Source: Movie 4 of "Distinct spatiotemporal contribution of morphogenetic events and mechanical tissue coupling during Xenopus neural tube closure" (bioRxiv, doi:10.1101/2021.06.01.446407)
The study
The authors film living frog embryos by confocal microscopy while the flat neural plate forms the neural tube. They track single cells, and in other experiments use morpholino knockdown and light-triggered ATP release, to ask what different parts of the neural plate and the neighbouring surface ectoderm contribute.

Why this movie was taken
It is part of the basic description of the neural plate; no knockdown or drug is mentioned for this embryo. It expresses membrane-GFP, which outlines cells and is shown here in greyscale. Left panel: caudal neural plate (toward the future spinal cord and hindbrain). Right panel: rostral neural plate (toward the future forebrain and midbrain). The file has two parts: first the recording alone, then a version with manually tracked cells. Coloured dots mark tracked cells and lines their paths; no meaning is given for individual colours. Time interval 3 min. No clock or scale bar is visible in the frames checked, and the panels' orientation is not stated.

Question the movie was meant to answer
How do cells in each region move relative to their neighbours, and does the shape of either region change over time?

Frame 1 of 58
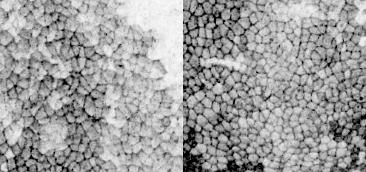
The neural plate is a sheet of ectoderm, two cell layers thick in *Xenopus*, that must narrow, lengthen, bend and close into the brain and spinal cord. In other work on vertebrate neural plates, two behaviours do most of this. In convergent extension, planar cell polarity signalling directs actomyosin to shorten selected junctions, so cells intercalate toward the midline and the tissue elongates head to tail. In apical constriction, calcium- and Shroom3-linked actomyosin shrinks the outer cell faces, so the sheet bends. Surface ectoderm borders the plate and moves medially as the folds rise. The movie compares caudal and rostral plate, asking whether cells exchange neighbours or stay together, and whether each region changes shape.

At the start, both regions are still broad mosaics of closely packed cells, outlined by membrane-GFP (membranes appear dark). Rostral cells form a fairly orderly pavement of compact polygons, with little sign of common elongation. Caudal cells look more irregular, with overlapping, uneven outlines, probably partly because the curved tissue crosses the optical plane at different depths. Neither region shows an obvious closed groove. One frame cannot reveal intercalation or constriction; small cell faces alone could reflect cell type, constriction or imaging depth.

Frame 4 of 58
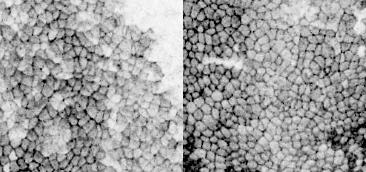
The caudal plate is already converging and extending. Over these nine minutes cells on its inner side move toward the middle by about 0.4 of a cell diameter, cells on the ragged outer side move the other way by roughly 0.1–0.3, and cells in between shift little. Cells toward the two ends of the field edge apart, so the tissue narrows by about 4% and lengthens by a similar amount. Drift of the whole embryo cannot bring two flanks toward each other. In other *Xenopus* work, this narrowing comes from polarised shortening of junctions as cells intercalate (PMC6115189), but I cannot resolve a neighbour exchange here, because outlines flicker from frame to frame.

The rostral plate behaves differently: its cells all drift the same way, by about three-quarters of a cell diameter, and the mosaic keeps its arrangement. The patch of small cells with strong membrane signal shifts along with the cells around it. Cells that move as a group are probably carried by tissue-scale forces, or by slight movement of the embryo, rather than crawling past one another. There is no clear, lasting shrinkage of cell faces in either region to indicate apical constriction.

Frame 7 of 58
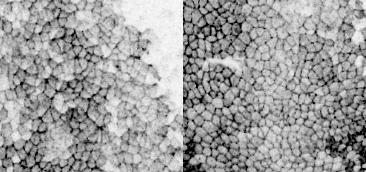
Convergent extension continues in the caudal plate. Inner-flank cells move about a third of a diameter toward the middle, ragged-side cells move about a quarter of a diameter the opposite way, and central cells hold still, while cells toward the ends separate. The field narrows and lengthens by about 5% each in nine minutes, the same pace as before, so this is a steady process and not a jitter.

The rostral plate is still moving mainly as a coherent sheet. Its cells step the same way from frame to frame, covering about one cell diameter, and keep most of their neighbours. Cells are faster on the side away from the pale, slit-like gap, so the sheet shears mildly as it travels. The small-cell patch at the leading side lags behind the cells approaching it, at about two-thirds of their speed, so the tissue between them must be compacting slightly, probably through small changes in cell shape or tilt.

The gap itself stays where it is while cells beside and beneath it move on by more than half a diameter. It therefore does not belong to the moving sheet and is more likely a shadow or a fixed obstruction. Neither region shows lasting apical shrinkage beyond the flicker of the outlines.

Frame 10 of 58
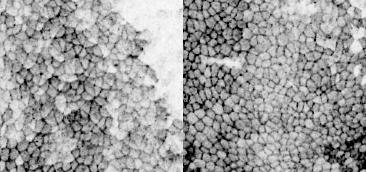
The rostral plate keeps flowing as a connected sheet, and its cells close in on slower tissue ahead. Several recognisable cells, including a large pale cell and its wedge-shaped neighbour, advance about one cell diameter in nine minutes in even steps and stay together as a cluster. The small-cell patch ahead moves the same way at only about two-thirds to three-quarters of that speed. Whole-embryo drift would carry both equally, so the tissue between them is probably being compressed, by narrowing or tilting cells or by exchanges I cannot resolve. Small faces there could reflect apical constriction, but I see no sustained shrinkage of individually followed cells.

Cells at the level of the slit-like gap advance by over half a diameter while the gap keeps its place. Its slight thinning therefore says little about tissue closing; it is probably a shadow the sheet slides beneath. The arc of cells I described beside it has loosened, so it was transient.

Caudal cells go on converging: inner-flank cells move inward by about a third of a diameter and ragged-side cells by about a quarter, with the centre nearly still. The field narrows by a further 4–5% and lengthens by about 3%. I cannot resolve which neighbours exchange.

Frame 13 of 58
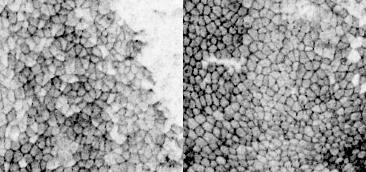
The rostral plate keeps flowing as a cohesive sheet, and its cells are staying together rather than sorting past one another. The two touching pale cells near its edge, a nearby straight chain of junctions and a knot of small-faced cells all advance about one cell diameter in similar steps. Their shared direction points to forces acting across the tissue. The chain stays straight while it travels, so it may carry tension along actomyosin-rich junctions, though membrane-GFP cannot show this.

Cells near the slit-like gap move the same way but at about two-thirds of this speed, so the rostral sheet shears between the two sides; simple whole-embryo drift would move both equally. The gap itself stays put as cells slide past it. The small-faced knot persists without clear further shrinkage, so it is not evidence of active apical constriction.

Caudal cells continue convergent extension at the same steady pace: the inner flank moves in by about a third of a diameter, the ragged flank by a smaller amount, and the ends separate, so the field narrows by about 4% and lengthens by 3–5%. Since the start it has become nearly a fifth narrower and about a fifth longer. Cells inside it do not look elongated to match, so they have probably begun to change neighbours.

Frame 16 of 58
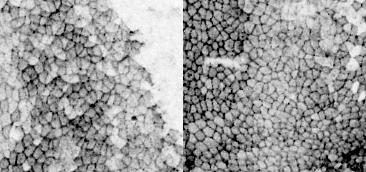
The rostral sheet is still flowing while its cells keep their neighbours. The two touching pale cells, the elongated pale cell beside them and the small-faced knot each advance about three-quarters of a cell diameter in even steps, keeping their spacing. This is transport by tissue-scale force, with little relative cell movement. Cells near the slit-like gap advance too, at about two-thirds of the speed on the far side, so mild shear persists. The strongly labelled small-cell patch ahead shifts with the flow but more slowly than the cells behind it, so slight compaction against it remains plausible.

The junction chain I called straight now looks bent, so sustained line tension is less likely. Beside the elongated pale cell, membrane signal concentrates into a small spot. A cell face may be constricting there, but the spot is too new to distinguish that from a local dip.

The caudal plate narrows by another 4% and lengthens by about 5%: inner- and outer-flank cells each move toward the middle by about a quarter of a diameter on average, while cells at the two ends move apart. I still cannot resolve the neighbour exchange that probably underlies this.

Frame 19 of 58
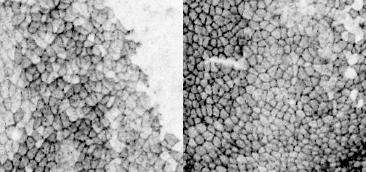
The rostral plate continues to flow as a connected epithelium. The two touching pale cells and the elongated pale cell below them each advance about three-quarters of a cell diameter in even steps, keeping their order and nearly constant spacing, so tissue-scale forces probably carry them without rearrangement. The dense membrane spot I raised as possible apical constriction travels with its neighbours at the same place beside the pale cell; it weakens somewhat but does not disappear. A small constricting or departing cell therefore remains possible, as does a fold.

Cells near the slit-like gap move slightly less than those on the far side, and they slide past the gap, which keeps its position. Its slight thinning need not involve any closing of tissue.

The caudal plate continues to converge and extend. Inner-flank cells move in by about a third of a diameter, the ragged outer flank by about a fifth, and pale cells deeper inside hardly move, while cells at the ends separate; the field narrows and lengthens by about 5% each. Pale cells elongated along the plate now line its inner side and move in behind the flank. I see no traceable neighbour exchange.

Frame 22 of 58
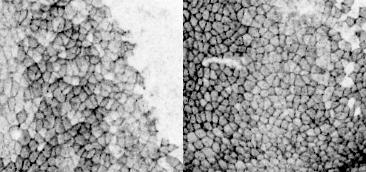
The caudal plate keeps narrowing at its steady pace. Its ragged outer flank moves inward by about a third of a diameter on average, while recognisable cells on the opposite side creep the other way by about a sixth, and cells toward the two ends separate. In nine minutes the field narrows by about 5% and lengthens by 4–5%. Whole-embryo drift cannot carry the two sides toward each other, and because individual cells move, a curved edge leaving focus is not enough to explain it. I cannot trace a neighbour exchange, but narrowing this long-lasting without visible elongation of the cells inside the plate makes intercalation the likely means.

Rostral cells keep flowing together. The two touching pale cells, the paired pale cells below them and a triangular cell deeper in the sheet all advance nearly one diameter in the same direction, with their order and spacing preserved. Cells near the slit-like gap advance about two-thirds as far and pass it while it stays in place, so the gap tells us nothing about how fast cells there move. Tissue-scale transport with mild shear remains the best reading. No followed cell clearly constricts its face.

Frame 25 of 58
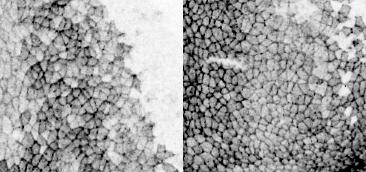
The caudal plate is still narrowing at the pace it has kept since the start. Its ragged outer flank moves inward by about a third of a cell, recognisable cells on the opposite side shift toward it by roughly a sixth, and cells toward one end pull away from the rest; the field narrows by about 5% and lengthens by about 3%. Because the opposing movement persists, embryo drift cannot explain it. I cannot follow a neighbour exchange, so intercalation remains probable rather than shown.

Rostral cells keep travelling as a connected sheet. The two touching pale cells and the pale pair below them advance nearly one diameter in even steps, with order and spacing preserved. On this faster side the cells behind gain on those in front, so the tissue there shortens along its travel by about 8%. A dense membrane spot at the contact between the touching cells is too new to interpret.

The slit-like gap varies in outline but stays in place while cells slide past it, so it is probably a shadow and not margins of tissue joining.

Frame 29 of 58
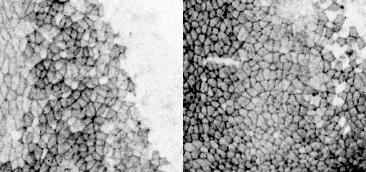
The caudal plate keeps narrowing. Cells on its ragged outer side move inward by about half a cell, recognisable cells on the opposite side move toward them by about a third, and the field narrows by about 9% and lengthens by about 6% in twelve minutes. The edge consists of whole, sharply outlined cells, so it is probably the limit of membrane-GFP-expressing cells; its movement is then real cell movement. Beyond the inner side, cells look elongated roughly parallel to the plate and travel inward with the flank, consistent with surface ectoderm or plate margin being drawn along. Cells within the plate, by contrast, look as compact as at the start, so the tissue's change of shape must come mainly from cells changing neighbours, although I cannot follow a single exchange.

Rostral cells remain a travelling sheet: the two touching pale cells advance about one diameter together. The dense spot between them vanished within one frame, so it was not constriction. The older spot beside the nearby elongated pale cell is still there after about 40 minutes and is now compact and strong, moving with its neighbours. This could be a constricting or departing cell, or simply a lasting membrane fold.

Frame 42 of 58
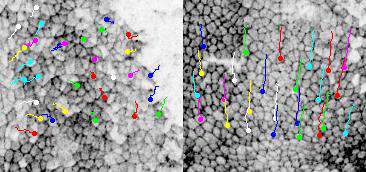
Cell tracks now lay out the convergent extension of the caudal plate. The recording has restarted with tracking, and this frame shows the same moment as 36 min in the first pass, so differences from the last frame are not elapsed change. Cells from opposite flanks move toward each other, while those between move far less. Paths also fan apart along the future body axis, with cells at one end heading away from those at the other. In 36 minutes the tracked field has narrowed by roughly 15–18% and lengthened by a similar amount, and some flank neighbours have separated lengthwise. Whole-embryo drift or focus loss cannot explain this pattern. Cell faces inside the field have not elongated to match, so intercalation is the likely means, although tracked cells are too sparse to show each exchange.

Rostral cells follow long, nearly parallel paths of about two and a half to four and a half diameters and keep their order, with only slight sideways convergence. This fits collective transport, and cells farther from the slit-like gap travel farther, so the sheet shears mildly. One tracked cell's path runs straight past the gap, which has stayed put, confirming that the gap is probably an optical shadow and not a closing furrow.

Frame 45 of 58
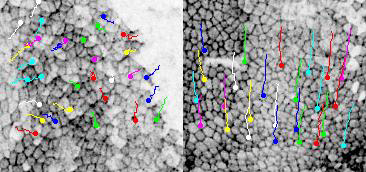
Convergent extension continues in the caudal plate, and lengthening is as clear as narrowing. Cells on the two flanks move toward the midline by about a quarter of a diameter on average and up to half. Several of those at the two ends move apart by up to half a diameter or more each, while cells near the centre shift little. In nine minutes the tracked field narrows by about 4% and lengthens by about 5–6%. Flanks pushing in while the ends spread suggests active remodelling, probably polarized junction shortening with cells intercalating. Sparse tracks cannot show each exchange.

Rostral cells all advance the same way, by about half to one and a third diameters, keep their order, and their field barely narrows. This is collective transport with mild shear: cells on the gap side average about two-thirds of a diameter, those in the centre three-quarters, and those on the far side nine-tenths, with considerable spread within each group.

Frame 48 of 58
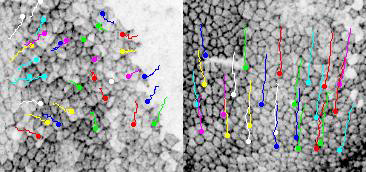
Both regions are remodelling, in different ways. The caudal plate continues convergent extension: flank cells move toward the midline by up to about two-thirds of a diameter, end cells separate, and central cells nearly hold still. The tracked field narrows by about 4–5% and lengthens by 5–6%. Two nearby cells on one flank separate lengthwise by over half a diameter as both move inward, as expected if neighbours intercalate between them. Their contacts are unresolved, so polarized junction remodelling remains probable.

Rostral cells still advance together, by about half to just over one diameter, and keep their order. Centrally and on the faster side, trailing cells generally outpace leading ones, so those parts of the field shorten by about 3–4% along their travel, while the gap side does not shorten; the whole narrows only slightly. The sheet is therefore compacting as it travels. Shrinking or tilting cell faces could do this without neighbour exchange, and apical constriction is a plausible cause: in *X. tropicalis*, most anterior plate cells constrict gradually through neurulation (PMC9010020). I cannot measure individual faces here.

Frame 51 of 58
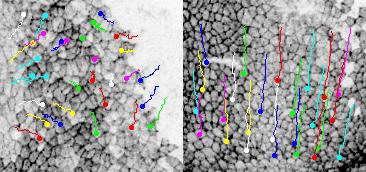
Convergent extension continues in the caudal plate. Flank cells keep approaching the midline, by up to two-thirds of a diameter on the ragged outer side but generally a quarter or less opposite, while end cells move apart. The tracked field narrows by about 5% and lengthens by 4–5%. Local motion is uneven: one outer-flank cell moves inward by over half a diameter while a tracked cell about two diameters away hardly moves. Such relative displacement fits intercalation driven by polarized junction shortening, although their contacts remain unresolved.

Rostral cells travel together by about a third to just over one diameter, keeping their order and spacing. Pale cells along the faster side move too, so the flow extends beyond the tracked cells. Compaction is uneven and shifts from place to place: central leading cells now slightly outpace trailing ones, while both sides shorten by about 2–3%. This uneven strain argues against uniform, sheet-wide apical constriction but allows local constriction.

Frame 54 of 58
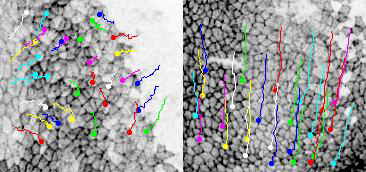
Convergent extension continues in the caudal plate and includes relative sliding between cells. Cells on the ragged flank move about a third of a diameter toward the midline and those opposite about half as far, so the tracked field narrows by about 5% while lengthening by about 3%. Inside one flank, one cell moves about two-thirds of a diameter toward the end of the field while a tracked cell just under two diameters away barely moves. Such slippage fits intercalation, probably through polarized junction shortening, though their contacts are unresolved.

The rostral sheet keeps flowing and compacts most strongly on the faster side, where trailing cells outpace leading ones and the field shortens by about 8%; the gap side shortens by about 3% and the centre less. Some faster-side cells also veer inward, narrowing the field by about 3%. Contraction along both axes suggests shrinking or tilting cell faces, so regional apical constriction becomes more plausible, though foreshortening on the curved embryo would look similar. One trailing cell swerves sideways by nearly a diameter, away from a tracked neighbour, so local rearrangement (or a tracking slip) qualifies my picture of preserved order.

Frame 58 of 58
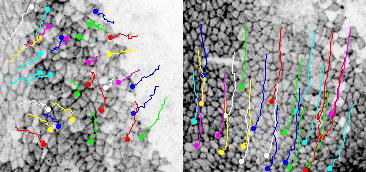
The caudal plate is still undergoing convergent extension as the recording ends. Flank cells move toward the midline by up to nearly one diameter, about a third to a half on average, so in twelve minutes the tracked field narrows by about 9% and lengthens by about 6%. Over the 84 minutes it has become roughly 30–40% narrower and 30–50% longer, depending on whether its outer extent or the average strain is measured, and it loses only about 5–10% of its area. Cell faces inside the plate have stayed as compact as at the start; had they stretched with the tissue they would now be clearly elongated. Two tracked cells lying across the axis have closed from nearly two diameters to about one, while another pair along it has opened from one and a half to nearly three. Cells must therefore have changed neighbours, probably by polarized junction shortening, which membrane-GFP alone cannot show.

The rostral sheet is transported and compacted instead. All cells advance the same way, about 0.4 to 1.3 diameters. Trailing cells outpace leading ones in the centre and on the faster side, shortening those parts by about 3–5%; the slower side does not shorten. Regional apical constriction or tilting remains plausible but unmeasured. Nearly all cells now also shift sideways together, so the swerve I read as possible local rearrangement is better seen as shared flow or embryo drift.

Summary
The neural plate closes by changing regional shape as its cells rearrange, contract or are carried. The recording lasts about 84 min (frames 1–29) and then replays with tracks (frames 30–58), so frame 58 shows the same moment as frame 29.

Caudal cells converge from both flanks while those toward the two ends separate and central cells move little. This is already underway in the first nine minutes and runs steadily, narrowing and lengthening the field by roughly 4–5% every nine minutes. By 84 min the tracked field is about 30–40% narrower and 30–50% longer (outer extent versus average strain), with its area nearly conserved. Cell faces do not elongate to match, so this is convergent extension by cell rearrangement, probably driven by polarized junction shortening.

Rostral cells flow in one direction throughout, mostly beside the same neighbours, by about five and a half to nine and a half cell diameters. Speed rises from the side near the slit-like gap to the far side. By 84 min the faster side has shortened along its travel by about a quarter, the centre by about 5% and the slower side hardly at all, and the field has narrowed moderately. Shrinking or tilting apical faces, or foreshortening on the curved embryo, could explain this; apparent face area falls by only about 10%, too little at this resolution to prove constriction. The gap stays fixed while cells pass it, so it is probably a shadow.

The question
The movie answers the question clearly for tissue shape and well, though indirectly, for neighbour exchange. Caudal cells move relative to one another, approaching across the plate and separating along it, and the region becomes narrower and longer from the start (frames 1–29, tracked in 30–58). Because the cells keep compact faces while the tissue changes its proportions about two and a half times, they must exchange neighbours, although individual contacts are unresolved. Rostral cells follow nearly parallel paths, mostly keep their order, and do not elongate as a region; their field compacts unevenly. Rostral constriction remains unproven. The frames give no orientation, but the movie's legend describes the rostral flow as anterior-directed. In another movie of the study, rostral cells of Vangl2 morphants travel far less than in the control, so the flow may depend on caudal extension pushing from behind; this movie alone cannot show that.

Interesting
1. Rostral compaction is graded. Trailing cells outpace leading cells on the faster side, while the slower side keeps its length (frames 1–29 and 30–58). Contractility may differ across the plate, or curvature may foreshorten one side. In *X. tropicalis*, most anterior plate cells constrict gradually through neurulation (PMC9010020). Confidence: moderate for the pattern, low for the cause. Test: segment apical areas in three dimensions with a myosin or calcium reporter.

2. Cells beyond the inner caudal flank look elongated parallel to the plate and move in with it (clear from about frame 13 onward). They may be passively stretched by the extending plate, or may be a different tissue such as surface ectoderm. Confidence: moderate for the shape, low for the cause. Test: stain for Sox2 and epidermal keratin, and measure recoil after laser cuts.

3. Caudal slippage is locally uneven although the tissue narrows steadily: some cells slide over half a diameter while cells about two diameters away hardly move (frames 48–54). Junction remodelling may occur in local bursts. Confidence: moderate for the slippage, low for bursts. Test: track every junction with myosin and Vangl2 reporters, then disrupt planar polarity in mosaic patches.

